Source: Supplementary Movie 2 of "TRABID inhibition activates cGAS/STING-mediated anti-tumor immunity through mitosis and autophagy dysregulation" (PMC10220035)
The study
The authors remove or inhibit TRABID (gene Zranb1), an enzyme that takes K29- and K33-linked ubiquitin chains off proteins, in mouse and human cells, and test what it does in cell division, autophagy and innate immune signalling.

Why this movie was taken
It is part of a time-lapse comparison of control and Trabid knockout cells. The cells are immortalised mouse embryonic fibroblasts from Zranb1 flox/flox embryos, infected with adenovirus carrying Cre recombinase to delete the gene; controls, filmed separately, received a luciferase adenovirus. Red is H2B-mCherry, which marks the chromosomes, overlaid on grey phase contrast. Single panel, 20x objective, one image every 2 min. The printed clock runs from -9 to 256 without a unit; the 2 min interval over 134 frames fits minutes. In the paper's matching figure, time is given relative to the first frame in late G2. No scale bar in the frames shown.

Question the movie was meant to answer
How do the chromosomes and the cell behave over time when a fibroblast lacking Trabid goes through division?

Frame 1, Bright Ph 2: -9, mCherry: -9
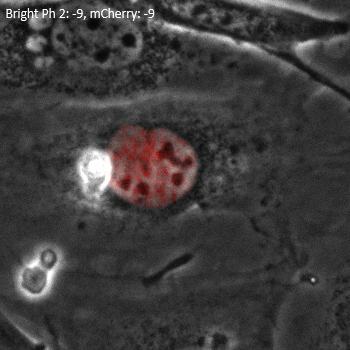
The large, flat mouse fibroblast at the centre is still in interphase, with its chromatin enclosed in a single nucleus. H2B-mCherry, a histone built into nucleosomes, spreads through the nucleus without separate condensed threads, and several nucleoli persist as phase-dark bodies, although at this resolution the histone signal does not clearly drop inside them. The smooth nuclear boundary suggests an intact envelope, and the cell has not rounded up. The negative clock time fits G2 shortly before the late-G2 reference point, though chromatin texture alone cannot establish that. The nucleus is slightly notched, and a phase-bright body without histone signal lies against it, possibly a vacuole or engulfed debris. A neighbouring nucleus lacks visible reporter.

In a normal division, Cdk1-cyclin B drives chromosome condensation, nucleolar disassembly and envelope breakdown. The spindle then aligns the chromosomes, and Aurora B in the chromosomal passenger complex helps correct faulty attachments. Once the checkpoint is satisfied, APC/C adds ubiquitin to securin and cyclin B, sister chromatids separate, and an actomyosin ring divides the cell. Because ubiquitin controls so many of these steps, losing an enzyme that trims K29 and K33 chains could disturb timing, alignment, segregation or cytokinesis. The knockout itself is not visible here; Cre treatment is the evidence for it, and any defect must be judged against the separately filmed control.

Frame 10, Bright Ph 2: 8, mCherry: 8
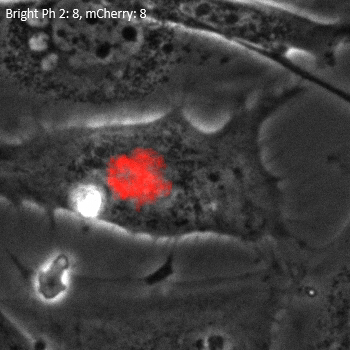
The fibroblast has entered mitosis, going from an intact nucleus through a short prophase to prometaphase. Chromatin begins to condense inside the intact nucleus at about 2–4 min: the nucleus shrinks and rounds up, H2B-mCherry becomes brighter and patchy, and the nucleoli thin, though several are still distinct at 4 min. By 6 min chromatin is coarser and the nucleoli are nearly gone, and by 8 min H2B-mCherry marks a smaller, ragged chromosome mass with no nucleoli. The signal probably brightens because condensin and histone changes pack the same histones more tightly, rather than through new synthesis. The envelope is unlabelled, but loss of the smooth boundary between 6 and 8 min suggests that Cdk1-cyclin B has triggered its breakdown, giving spindle microtubules access to kinetochores.

The cell margin begins retracting by about 2 min, leaving scalloped, phase-bright edges as the cell draws inward. This fits mitotic rounding, in which adhesions loosen and cortical actomyosin tension rises. If the deletion worked, this cell can condense its chromosomes and enter mitosis without Trabid; alignment is still to be tested.

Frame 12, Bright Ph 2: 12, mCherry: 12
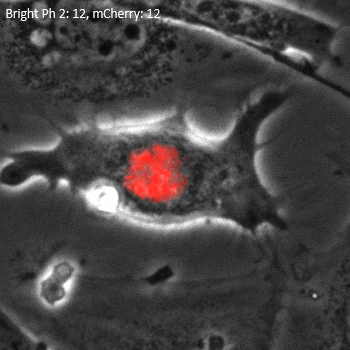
The fibroblast is now rounding up quickly while its chromosomes remain in prometaphase. Both long margins draw in and brighten in phase, as expected of a flat cell becoming thicker. The cytoplasm withdraws from its ends, leaving narrow, dark arms, probably where the last adhesions still hold the substrate. In other cells, RhoA-driven cortical myosin and loss of focal adhesions power this change, making room for a spindle.

The chromosome mass shifts about a quarter of its width along the cell, but the phase-bright body moves the same way, so the contracting cell body is probably carrying both. H2B-mCherry still marks a broad, ragged cluster with no plate. A chromosome arm projecting at 8 min is drawn in by 10 min, and a faint speck beside the mass at 12 min could be a peripheral chromosome. Microtubule capture is probably under way, though the spindle is unlabelled. Only 4–6 min after apparent envelope breakdown, the missing plate is not evidence of a defect.

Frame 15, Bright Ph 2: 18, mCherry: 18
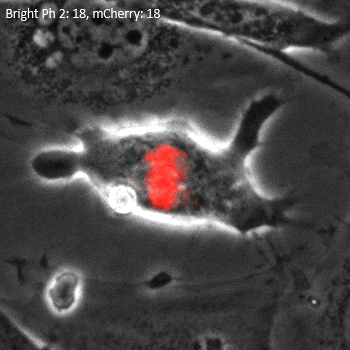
The spindle is gathering the chromosomes toward its equator, taking the fibroblast from prometaphase toward metaphase. The H2B-mCherry mass is still broad at 14 min, narrows by 16 min, and by 18 min forms a thick, ragged band across the cell's long axis. The unlabelled spindle therefore probably lies along that axis, with kinetochore motors and microtubule dynamics pulling and pushing chromosomes into place.

Alignment is incomplete: faint histone specks lie on both sides of the band, one near the phase-bright body. They are probably unaligned chromosomes or protruding arms, partly out of focus. In other cells even one unattached kinetochore can sustain the checkpoint and restrain APC/C. At about 10–12 min after apparent envelope breakdown, a few stragglers are still normal, so gross congression is working if the deletion succeeded.

Rounding continues unevenly. One end retracts into a blunt, dark lobe, mostly before 14 min, while the opposite arms persist, probably still anchored.

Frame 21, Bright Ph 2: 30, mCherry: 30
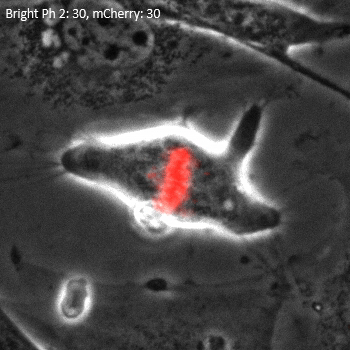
The fibroblast is now in late prometaphase or near metaphase, with most chromosomes balanced at the spindle equator but some histone still outside the plate. The H2B-mCherry band narrows, mainly by 26 min, then holds. A faint speck beside it persists from 20 min and lies closer to the plate by 30 min, with weaker ones opposite. These could be late-aligning chromosomes or arms; if any kinetochore is unattached, the checkpoint would probably still restrain APC/C. No sisters have separated about 22–24 min after apparent envelope breakdown, which is not yet clearly a delay.

From about 24 min the plate tilts until it stands square to the line joining the cell's two main tips. The spindle has probably turned with it, perhaps guided by cortical dynein and remaining adhesions. The cell shortens: its necked lobe merges into a cone trailing fine retraction fibres, but one side arm persists, so rounding remains incomplete. The phase-bright body bulges past the margin by 26 min, making a surface position plausible.

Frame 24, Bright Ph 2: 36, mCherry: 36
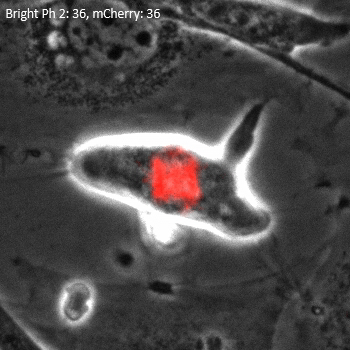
The fibroblast enters anaphase: sister chromatids begin moving toward opposite poles along the cell's long axis. The H2B-mCherry plate is unchanged at 32 min, thickens by 34 min, and by 36 min is nearly square, with two denser, shorter edges facing the poles. A plate tilting toward the viewer could also widen, but the paired edges favour separation. APC/C has therefore probably marked securin and cyclin B for destruction, freeing separase to cut cohesin, roughly 25–28 min after apparent envelope breakdown. This cell shows no obvious prolonged checkpoint arrest.

Histone signal still fills the space between the two sets and arcs beyond their ends. Trailing arms would look like this so early, so it is not yet evidence of bridges or lagging chromosomes. Faint specks persist poleward, and their fate matters.

The cone-shaped end retracts and becomes blunt while the side arm stays anchored. No cleavage furrow is visible. The phase-bright body now projects outside the margin, further supporting a surface position.

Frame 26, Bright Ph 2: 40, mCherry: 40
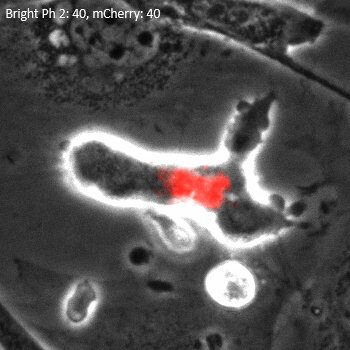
The fibroblast is moving into late anaphase and starting cytokinesis, but its sister chromatids are not separating cleanly. The H2B-mCherry mass lengthens along the cell, mostly between 38 and 40 min, becoming two lobes joined by a broad, dense neck that still holds about 60% of the lobes' signal, 8 min after the last undisturbed plate. In the separately filmed control cell a gap opens within 2 min of the last plate, and the midzone signal falls to about 15% by 4 min, so trailing arms alone explain this poorly. Chromatin bridges or lagging chromosomes from unresolved sister DNA or faulty attachments are likely, though overlap in depth could hide a gap. Faint histone remains poleward of both lobes.

Mainly between 38 and 40 min, the cell narrows around this chromatin, with a bright indentation on one side. Spindle signals have probably activated RhoA and an actomyosin ring, so the furrow is starting before the midzone is cleared; the control's furrow forms over cleared cytoplasm. Blebs erupt at the same time on the side arm and at the cell tips, probably from high cortical tension where membrane is weakly held. A Trabid-related segregation defect is plausible, but one control cell cannot establish it.

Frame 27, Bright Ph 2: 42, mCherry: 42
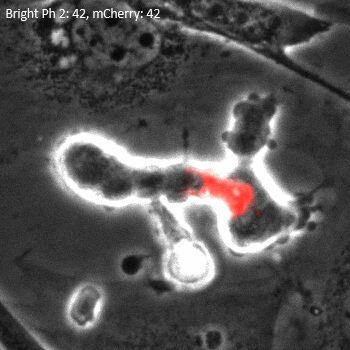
The fibroblast keeps contracting, but its sister chromatids still fail to part, and the whole chromatin mass is carried toward the branched end. Both ends of the H2B-mCherry signal shift the same way by similar amounts, so this is mostly bulk movement, with little new separation. Probably the tense cortex is squeezing cytoplasm from a narrowing, chromatin-filled waist toward the wider end. The dense lobe now sits in that end, while the opposite lobe has thinned into a tapering, forked tail. The fork could be a thin chromatid set curved around its pole, or trailing DNA; a tilt out of focus could also dim it. With no gap visible, bridging or entangled sisters look more likely, and dividing here would risk uneven DNA shares.

The cell narrows along its middle, more like a long waist than a focused ring. Blebs now stud the side arm as its base pinches, suggesting high tension well away from the waist.

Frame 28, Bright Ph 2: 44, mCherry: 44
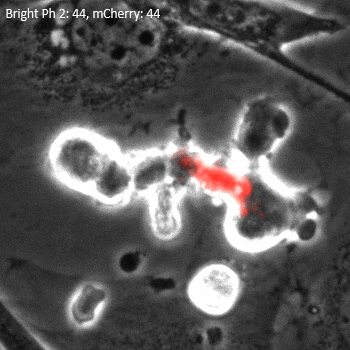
The fibroblast's cortex is now contracting at several places at once, with unseparated chromatin still filling its waist. Between 42 and 44 min the waist tightens around the H2B-mCherry mass, which becomes a narrower rod, densest in its middle and thinning to a tuft at one end and a hooked strand at the other. In a clean anaphase most histone would sit in two polar masses, so bulk DNA stuck between them strengthens the case for failed segregation, although the blurred signal means defocus could hide a gap.

A second deep constriction, with no histone signal, pinches off the far lobe, the side arm's neck stays tight, and large blebs replace small ones. Actomyosin tension is therefore probably spread across the cortex rather than confined to one midzone-directed ring.

A phase-bright sphere, probably the body that lay against the cell, had already come away at 40 min, sat at the tip of a long stalk at 42 min, and is apart again as the stalk recoils into a blunt lobe. A loosely tethered body on the cell surface would behave like this; an internal vacuole would not.

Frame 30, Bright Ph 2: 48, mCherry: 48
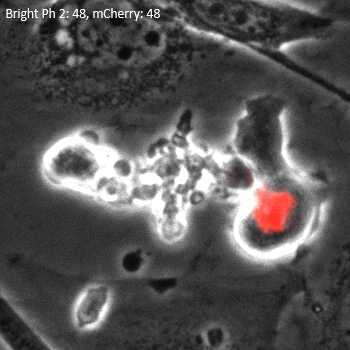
The fibroblast's constricting cortex squeezes nearly all its chromatin into one side instead of sharing it between two daughters. At 46 min the tight waist divides the H2B-mCherry mass unequally, the larger part in the rounded lobe and the smaller, about half as large, still outside. A faint strand crosses between them, but glare from the thick cell edge would mask histone there, so the gap may not be real. By 48 min that lobe holds one larger, compact mass, and only about 2% of the signal remains in the small compartment beside the neck. The smaller part was therefore probably pushed or pulled back through, perhaps by linked sister chromatids under cortical pressure, although some could be out of focus or hidden by the glare. If this lasts, one cell would keep almost double DNA beside a nearly DNA-free fragment.

The waist breaks up into a cluster of blebs, consistent with intense contraction where membrane is poorly anchored. Meanwhile the side arm loses its blebs, flattens, and its neck widens into the chromatin-holding lobe, suggesting local relaxation and the start of respreading. Whether Trabid loss causes this cannot be told from one cell.

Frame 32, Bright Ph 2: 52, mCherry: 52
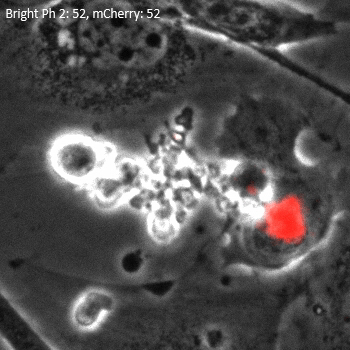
The lobe holding the chromatin is respreading as if leaving mitosis, while the rest of the fibroblast stays contracted. By 50 min its thick, phase-bright rim has largely collapsed, and by 52 min thin lamella surrounds it and extends from the side arm, nearly filling the bay between them. In other cells, falling Cdk1 activity after anaphase lets adhesions re-form and Rac-driven actin push the edge outward, so cyclin B has probably been destroyed despite the failed segregation.

H2B-mCherry remains one dense mass with smoother edges, with no second set emerging, and shifts slightly away from the neck. Decondensation and a new envelope cannot be judged yet. The small compartment beside the neck keeps a histone spot, sharper since 50 min, probably a chromosome fragment or lagging chromosome and a possible micronucleus.

The blebbed remainder does not spread, and its far lobe rounds into a bright sphere, suggesting persistent cortical tension there. Whether it is still connected by cytoplasm is unclear.

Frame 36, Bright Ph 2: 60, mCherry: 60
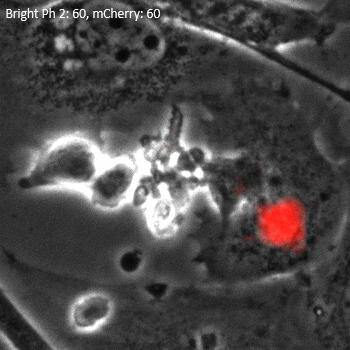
The chromatin-holding lobe continues to leave mitosis, and cytoplasm that appears to lack chromatin is now starting to respread too. Between 54 and 60 min the lobe flattens into a broad, granular lamella, and the small compartment beside the neck loses its bright rim and sinks into it. This returns that compartment's stray histone to the same cytoplasm.

H2B-mCherry still marks one main mass, now slightly broader with softer edges, which could be early decondensation or simply flattening; no nucleoli have returned. The stray spot dims and opens into a curled strand, and another lies beside the main mass, so several pieces could become micronuclei.

The far lobe, which had rounded up by 52 min, elongates from about 56 min and anchors a pointed tip by 60 min, while its neighbour swells into a second body. Mitotic exit has therefore probably relaxed this end as well, without needing a nucleus locally. Blebs between the halves become fewer and coarser, as cortical tension falls, but whether the cytoplasm remains continuous there is still unclear.

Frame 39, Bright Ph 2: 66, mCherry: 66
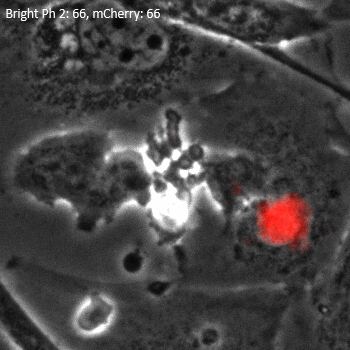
The chromatin-poor half of the fibroblast now respreads quickly, and its extra constriction reopens. The far lobe flattens first, by 62 min. The neck to its neighbour then widens, and by 66 min the two form one granular sheet with scalloped edges and a dark protrusion, probably a new adhesion site. That constriction was therefore reversible cortical contraction, not a completed cut. No histone mass appears in this sheet even as it thins, which strengthens the case that nearly all the DNA went to the other half. Enucleated cytoplasts in other studies also spread, using actin and adhesion proteins already made.

Relaxation is uneven: the waist keeps its blebs, and a lobe there becomes intensely phase-bright by 62 min, probably by rounding up, before a thin fringe spreads from its base. Whether the halves remain joined is still hidden.

H2B-mCherry's main mass changes little, with softer edges and no clear nucleoli, so nuclear re-formation remains unproven. The stray strand condenses back toward a spot, consistent with a separate chromatin fragment.

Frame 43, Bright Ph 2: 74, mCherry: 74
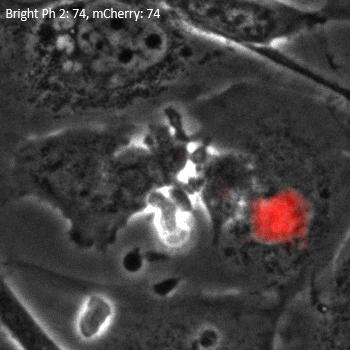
The fibroblast continues to leave mitosis: its chromatin starts to loosen while the waist gives up part of its cortical tension. The main H2B-mCherry mass broadens slightly and turns from dense to mottled, clearest at 74 min. This fits histone spreading as condensation reverses, although flattening would thin the signal too; no nucleoli or smooth nuclear boundary is clear. The stray piece becomes fainter and more diffuse, through decondensation or defocus.

The chromatin-poor sheet flattens further, losing much of its bright rim and spreading up against the waist by 72–74 min. No sizeable histone mass appears there, only flecks barely above background near the waist. The rounded waist lobe dims from 70 min and becomes an elongated, grey-centred lobe, probably by thinning as actomyosin relaxes. The fringe noted at its base retracts by 70 min, so that spreading was only transient.

Blebs become fewer, but bright material still hides whether the halves remain joined, so completed abscission and regression are both possible.

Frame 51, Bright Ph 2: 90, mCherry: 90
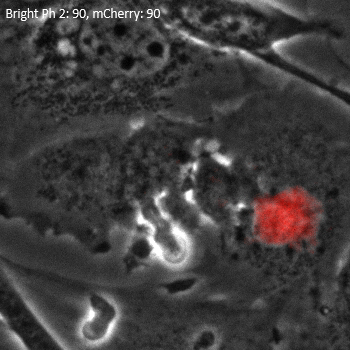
The fibroblast's two halves keep relaxing out of mitosis, and the barrier between them is thinning. The chromatin-poor sheet pushes its free margin outward, with dark tips probably marking new adhesions, and spreads along its opposite edge, where the dark arm disappears by 82 min. Still no sizeable histone mass appears there, so the unequal DNA distribution persists some 55 min after anaphase onset.

At the waist, the blebbed lobe narrows, and by 88–90 min its base opens into a grey neck that seems to join the sheet. The bright ridge between the halves shrinks into separate pieces, mainly after 84 min, as rounded membrane flattens. Granular cytoplasm now lies close on both sides, which makes furrow regression more plausible, but touching or overlapping edges would look similar.

H2B-mCherry's main mass broadens slightly and grows more mottled, favouring slow decondensation over flattening alone. It remains angular, without clear nucleoli, and the stray histone is barely above background.

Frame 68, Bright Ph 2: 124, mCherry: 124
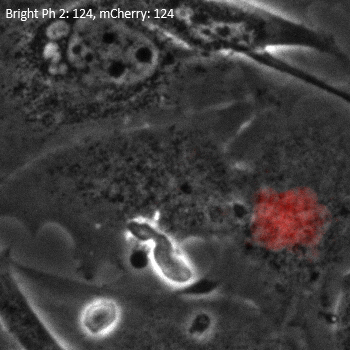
The fibroblast's two halves lose most of the visible border between them, but furrow regression and two flat cells overlapping look alike here. The bright ridge is still a nearly continuous line at 96 min, breaks up by 102 min and is mostly gone by 106 min. Granular cytoplasm then reaches the chromatin from the chromatin-poor sheet without a visible edge, but short bright segments persist farther along the same line, and a thin line runs out from them by 118 min. Flat cells give little phase contrast where they overlap, and even the separated daughters in the control film show only a faint border in places. Regression, as happens in other cells when chromatin bridges are left unresolved (PMC8699595), is therefore possible but not shown.

H2B-mCherry's main mass keeps broadening and dimming into mottled, lobed chromatin with no second mass, so this half probably retains nearly all the replicated DNA, close to 4N if the cell began diploid. Decondensation continues, but nucleoli are still not clear.

The elongated waist lobe narrows and its base closes behind a bright edge by about 112 min, so the neck I saw at 90 min was not a lasting opening; it may be a fragment or protrusion. Smooth, rounded lamellae now extend from the sheet's free margin.

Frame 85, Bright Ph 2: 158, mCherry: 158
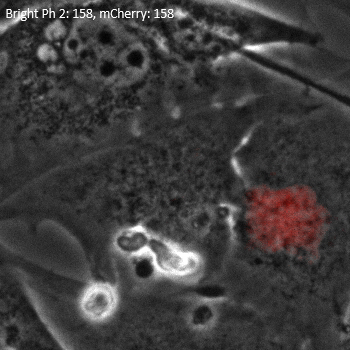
The fibroblast shows a clearer boundary between its two halves again, which weakens the case that they have merged. A phase-bright line sharpens mainly from 146 to 152 min and by 158 min runs in segments between the chromatin-poor sheet and the chromatin. Abutting or overlapping edges, thickening as each side pulls or ruffles, could produce it, as could a membrane fold over continuous cytoplasm. Separation into a nucleated cell and a nearly DNA-free cytoplast, regression, and a persisting narrow bridge all remain possible.

H2B-mCherry's main mass still spreads slowly, gaining about a tenth in area, but stays mottled and lobed, with no clear nucleoli about two hours after anaphase onset. In the control film the daughter nuclei are round, with phase-dark nucleoli, roughly an hour after anaphase onset. The unseparated chromosomes are probably enclosed in one misshapen nucleus, though the envelope is unlabelled.

The waist lobe swings around its narrow end by about 142 min, and that end later rounds into beads. It is probably a protrusion or fragment resting on the sheet, still contractile and not firmly spread.

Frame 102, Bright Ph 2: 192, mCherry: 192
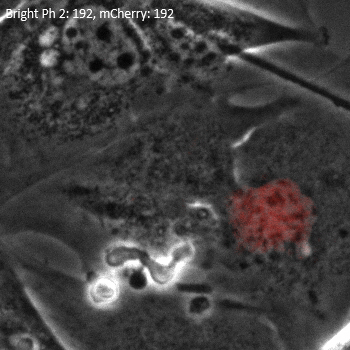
The fibroblast loses much of the boundary that had reappeared between its halves, which would fit a common cytoplasm but does not prove it. Beside the chromatin, the lower segment fades from about 174 min and by 180 min has shrunk to a short hook lying over the chromatin-poor sheet. Granular cytoplasm then lies on both sides with no visible edge, while the upper segment persists. A fold or ruffle relaxing over joined cytoplasm would explain this, but so would a thin overlap between separate cells.

The H2B-mCherry mass moves toward the sheet by roughly a fifth of its width, probably through cytoskeletal pulling or cell-body movement. It stays single, mottled and lobed. At least two phase-dark bodies keep their places within the chromatin as it moves, one of them becoming more compact, so they could be nucleoli re-forming. They are far less distinct than the neighbour's, so nuclear recovery looks late and abnormal more than 2.5 hours after anaphase onset.

The waist lobe loses its beading and bends at its wide end from 174 min, so it is still deformable, whether by its own contraction or the sheet's movement. Dark streaks on the sheet suggest ongoing adhesion or actin remodelling.

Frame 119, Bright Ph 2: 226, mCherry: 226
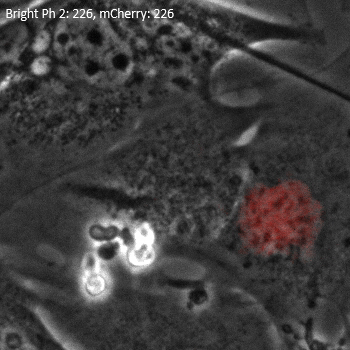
The fibroblast's nucleus still has not recovered a normal interphase form, and a partition between its halves is showing again. H2B-mCherry remains one coarse, lobed mass more than three hours after anaphase onset. The phase-dark bodies within it persist in place but stay irregular, and none resembles the neighbour's compact nucleoli. Incomplete decondensation or a deeply folded, multilobed envelope could explain this. No second nucleus appears.

The hook beside the chromatin shrinks to a point by 214 min and is nearly gone by 220 min, but by 226 min a fine line runs between the granular sheet and the chromatin. The upper segment has widened into a smooth lens, resembling a gap between cell edges. Together these weaken the common-cytoplasm reading at 192 min, although a fold over joined cytoplasm remains possible.

The waist lobe shortens and rounds into bright beads, mainly after 210 min, so it is probably a contractile, poorly attached cytoplasmic fragment or protrusion, without visible histone. The rounded body near it stretches toward it by 214 min and draws back by 220 min. That body lay beside the cell before mitosis began, so this division did not produce it.

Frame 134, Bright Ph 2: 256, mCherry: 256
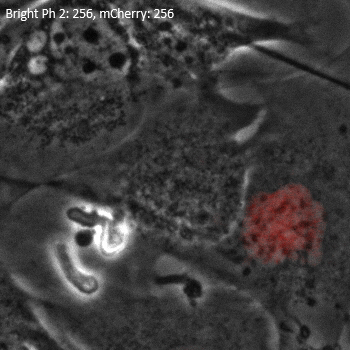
The fibroblast ends the movie with one abnormal chromatin mass and a clearer border beside it, which makes a nearly DNA-free cytoplast more likely than a merged cell. The fine line sharpens by 242 min, and by 250–256 min it curves around the granular sheet's lower corner, as a cell edge would. The sheet's granular cytoplasm also looks more compact within it. A membrane fold or hidden narrow bridge still cannot be excluded.

H2B-mCherry stays single, coarse and lobed about 220 min after anaphase onset. The mass covers roughly half the area of the control's two daughter nuclei together near the end of their film. Its few irregular phase-dark bodies may be nucleoli, whereas the control nuclei are round with many clear ones, so nuclear recovery is slow or defective.

The waist lobe puts out a thin finger at 228–230 min and has curled into a tight hairpin by the end, so it keeps remodelling its cortex without visible chromatin. The separate rounded body, present since before mitosis, stretches into a smooth, bent rod from 242 min.

This cell entered mitosis and reached anaphase about as quickly as the control but failed to segregate its chromosomes. Linking that to Trabid loss depends on more cells of both kinds.

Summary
Mitosis normally couples chromosome separation to cell division: the spindle aligns sister chromatids, APC/C releases them, and an actomyosin ring cleaves between two cleared chromosome sets. Here the fibroblast condensed its chromatin from about 2–4 min and probably broke down its nuclear envelope at 6–8 min, rounding as it did so. By 18–30 min the spindle had gathered most H2B-mCherry into a plate, with a few specks outside. The plate widened at 34–36 min, suggesting anaphase onset, and stretched into two joined lobes by 40 min, but two separate sets never emerged. From 38–40 min the cortex contracted around the chromatin and blebbed violently, and by 46–48 min nearly all the chromatin had been squeezed into one half. Both halves then respread, the nucleated one from about 50 min and the chromatin-poor one from about 54 min. The single mass broadened and dimmed into mottled, lobed chromatin with only a few irregular bodies that could be nucleoli by 256 min. The border between the halves faded and returned repeatedly, so whether abscission or furrow regression occurred remains open.

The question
The fibroblast enters mitosis, forms a plate and reaches anaphase about as quickly as the one control cell, then fails at segregation and equal division. In the control a gap opens within 2 min of the last plate, the furrow closes over cleared cytoplasm, and two round nuclei form. Here about 60% of the lobes' signal still lies between them 8 min after the last plate, the furrow closes on it at 42–46 min, and one half keeps about 98% of the visible histone from 48 min. Two outcomes fit: one roughly 4N cell beside a nearly DNA-free cytoplast, slightly favoured by the border at 250–256 min, or one cell after furrow regression. The movie therefore answers partly: the segregation failure is well supported, the fate of cytokinesis is not. It follows one cell, the deletion is not visible and the comparison rests on one control, so it cannot assign the cause to Trabid loss.

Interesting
First, contraction began while chromatin still filled the division plane (38–46 min). The cell may have left mitosis with sisters still joined, through entangled DNA, uncut cohesin or faulty attachments. The uncoupling is fairly certain, its cause is not. Imaging kinetochores, tubulin and a cyclin B or separase sensor, and staining for ultrafine bridges, would separate these.

Second, blebs and extra constrictions appeared across the waist and arm as well as at the tips (40–52 min), with nothing comparable in the control. Blebs at the poles are usual in anaphase HeLa cells, where a formin-built cortical actin network keeps them there (PMC8065111). Midzone signals may fail to confine RhoA here, or the cortex may be weak, although trapped chromatin or cortical pressure could do the same. I am moderately confident that contraction was misplaced. A RhoA sensor with myosin and Aurora B imaging, plus Trabid rescue with active and catalytically dead enzyme, would test it.

Third, the chromatin stayed coarse and lobed some 220 min after anaphase onset, whereas control daughters had round nuclei with nucleoli within roughly an hour. Stray histone, about 2% of the signal, lay apart at 48–54 min and faded later. Nuclear reassembly may be defective, with possible micronuclei, but defocus and overlying granules limit confidence. Lamin, nucleolar and cGAS markers in three-dimensional imaging would test both.

